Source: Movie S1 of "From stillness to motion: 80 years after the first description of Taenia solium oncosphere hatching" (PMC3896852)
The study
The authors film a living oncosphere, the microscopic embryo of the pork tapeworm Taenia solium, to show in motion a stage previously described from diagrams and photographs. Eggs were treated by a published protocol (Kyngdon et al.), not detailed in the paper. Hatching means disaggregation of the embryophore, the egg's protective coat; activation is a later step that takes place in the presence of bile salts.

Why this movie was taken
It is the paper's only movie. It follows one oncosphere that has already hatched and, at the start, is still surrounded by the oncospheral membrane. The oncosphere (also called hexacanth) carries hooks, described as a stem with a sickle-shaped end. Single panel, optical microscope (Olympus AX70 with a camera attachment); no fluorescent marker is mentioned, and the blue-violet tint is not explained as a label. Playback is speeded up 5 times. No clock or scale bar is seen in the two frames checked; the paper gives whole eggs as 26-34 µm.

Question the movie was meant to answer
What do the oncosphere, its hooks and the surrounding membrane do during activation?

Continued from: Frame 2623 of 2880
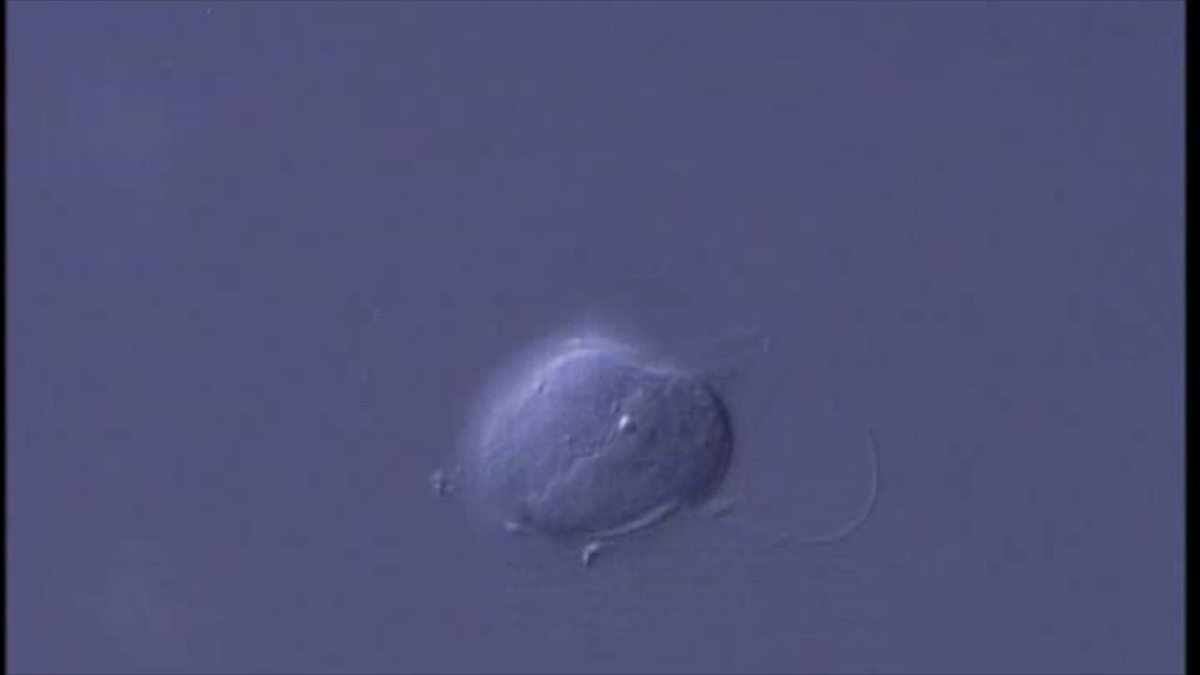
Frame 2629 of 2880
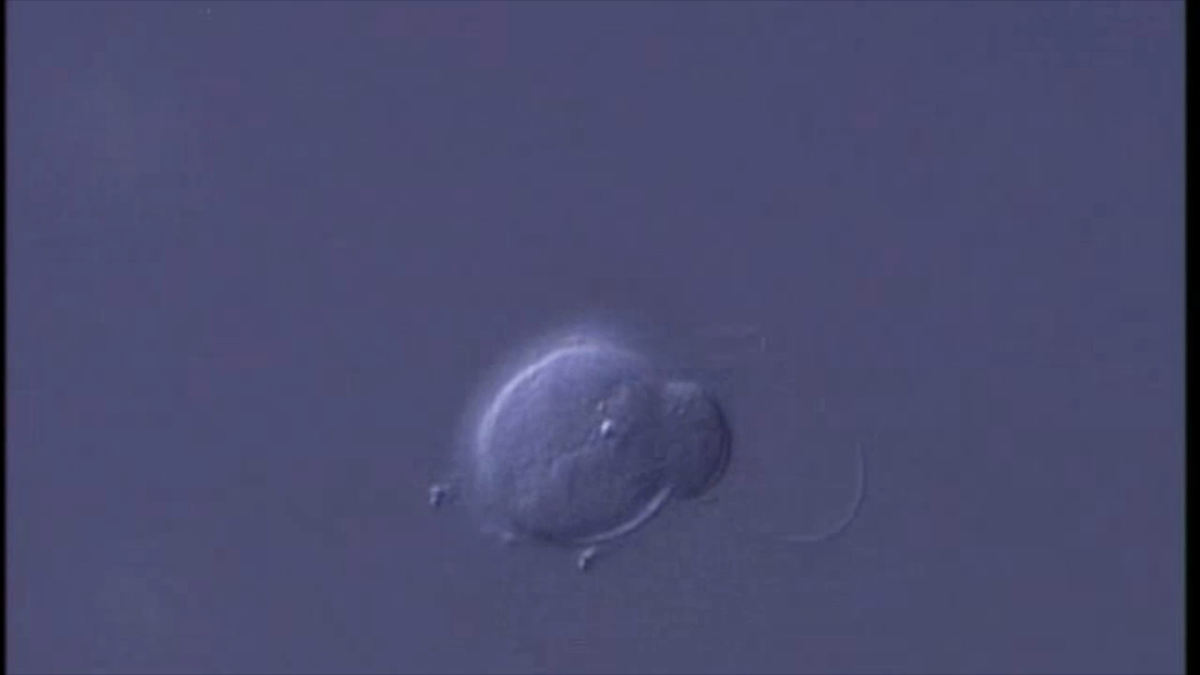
The oncosphere tightens its waist further, turning the shallow constriction into a deep neck that sets off the narrow end as a distinct rounded knob. Both flanks pinch inward while the wider part becomes rounder and bulges along its membrane-bordered flank. The refractile granule moves away from the knob, whose outer edge barely shifts, so ring-like muscle is probably pushing tissue toward the wider end. Most of the granule's movement comes in one step as the whole field dims, possibly a skip in the footage, so that speed is uncertain; the neck then deepens more steadily.

No hook stroke is visible. The hooked point outside the body and the cluster at the wider end both shift slightly outward without changing their tilt, so probably the swelling body or moving fluid carries them.

The oncospheral membrane's line now stands out as a thick crescent ending near the neck, while the outer arc moves slightly closer to the knob. The larva is deforming beside its loose membrane, but not moving farther from it.

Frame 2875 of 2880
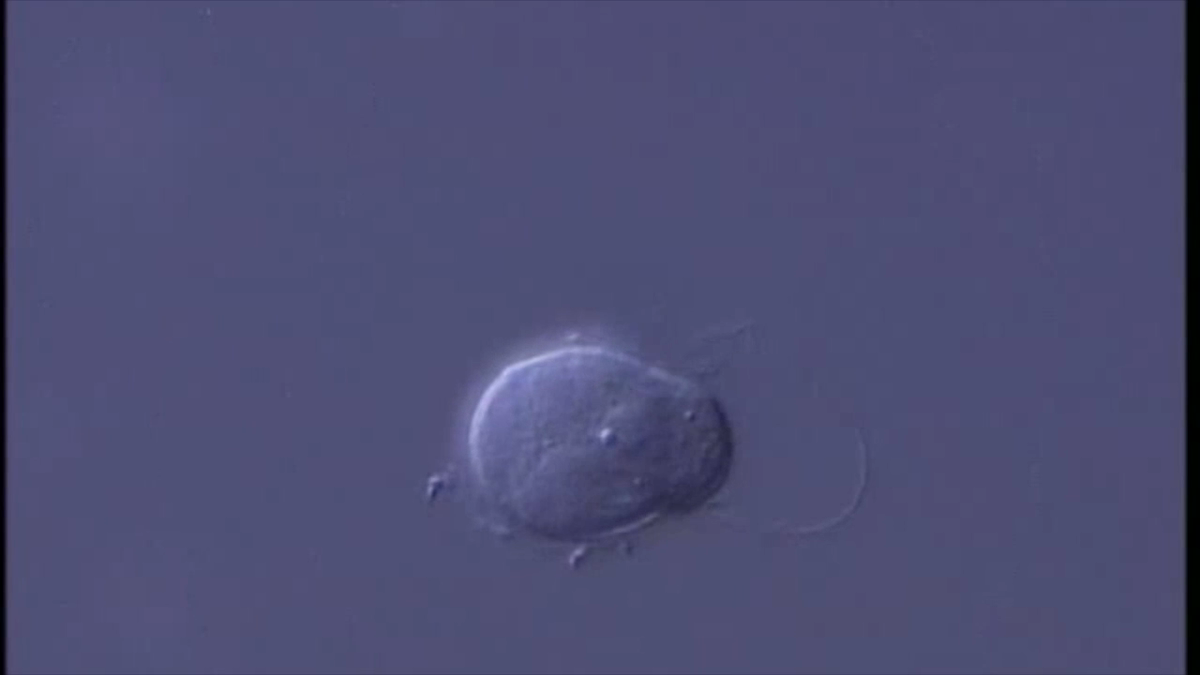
The oncosphere keeps cycling through waist squeezes and relaxations as the movie ends. Its deep neck opens until the body is a smooth oval, then necks form and refill at least four more times, some shallow and one nearly as deep as the first, before mostly relaxing to leave shallow dents. The intervals are roughly 30 to 55 frames. Because the constriction returns to much the same place, one band of muscle is probably contracting repeatedly. Small dots in the narrow end appear mostly as it refills and fade in deep squeezes, so tissue shifts or tilts through focus there. The larva gains little ground, probably because nothing anchors it to turn squeezing into travel.

No hook stroke is resolved. A bright point at the body edge where the hook used to emerge returns briefly, but no blade tip is seen beyond it, so the hooks are probably withdrawn or out of focus. The particles just outside the body barely move through these cycles and are probably attached debris.

The oncospheral membrane's flank crescent widens with each neck and thins as the body refills, while the outer arc stays nearly fixed. Over the movie, squeezing and hook strokes deform and probably loosen the envelopes, but full escape is not shown.

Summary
The oncosphere is a soft, muscular larva carrying rigid hooks inside loose envelopes. Its muscles squeeze a body of probably near-constant volume, so tissue pushed from one place swells another, while muscles on the hook collars and bases probably swing the hooks. Two envelopes can be told apart: the oncospheral membrane around the whole larva, and a dome over the hooks that is probably the hook region membrane known from Echinococcus (PMC5846836). Times are frame numbers, since no clock is shown and a dissolve near 769 hides an unknown interval.

By 151, paired stems pivoted as the body indented. A fast squeeze at 157 led to a two-lobed posture held until about 321, then further reshaping to 757, with no visible breach. After the dissolve, the larva elongated and pinched its waist (769–1129). Between about 1190 and 1500 the oncospheral membrane moved away by about a third of the body length, leaving a loose, interrupted sheet. Hooks then made about ten strokes, one every 45 frames or so (1490–1945), tenting the dome. From about 1950, waist squeezes recurred, mostly every 30–60 frames, to the end; hook tips still appeared repeatedly until about 2550, then no more strokes were resolved. There was little net travel.

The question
The movie answers this partly. The oncosphere contracts repeatedly, changing from whole-body squeezes (151–427) to elongation and waist squeezing (769–1129), bending with roll (1129–1490), rhythmic hook strokes (1490–1945) and recurring waist squeezes (1950–2875). The hooks pivot, protract and retract; roll and focus explain some apparent hook movements. The oncospheral membrane surrounds the larva at first, follows it loosely, separates along one side, and persists as arcs and a flank line to the end. The dome over the hooks is stretched by the strokes and is not seen after about 1950.

Membrane loosening is therefore clear, but rupture and full escape are not. Without a control lacking bile salts, or hook and membrane labels, the movie cannot say whether hooks, squeezing or the medium loosens it.

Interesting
1. The waist constriction returns to nearly the same place from about 1950 on, becoming deeper after 2450 while hook strokes fade. One circumferential muscle band may be driven rhythmically, perhaps as a crawling movement with nothing to grip, and the larva may switch from a hook programme to a squeezing one. I am confident of the recurrence, unsure of the cause, and focus may hide late strokes. Phalloidin staining would locate the muscle; filming larvae in a soft gel would test whether squeezing produces travel.

2. The membrane's largest displacement (about 1190–1500) precedes the rhythmic hook strokes, and comes mostly from the membrane moving out rather than the body pulling back. The medium, swelling or body squeezing may loosen it before hooks contribute, although in T. solium the hooks are credited with shedding this membrane (PMC4749246), and earlier strokes could be hidden by focus or the dissolve. Confidence is low. Continuous, three-dimensional imaging, with and without bile salts and with larvae paralysed, would separate these causes.

3. Hook strokes (about every 45 frames) and body lengthening (about every 50) run at similar rates but out of step at 1490–1950, and later hook appearances do not follow the waist squeezes. Hook muscles probably act partly independently of body squeezing. Confidence is moderate, because roll contributes and the tip was followed in one focal plane. Tracking hooks and body outline in three dimensions, then locally ablating hook muscles, would test this.

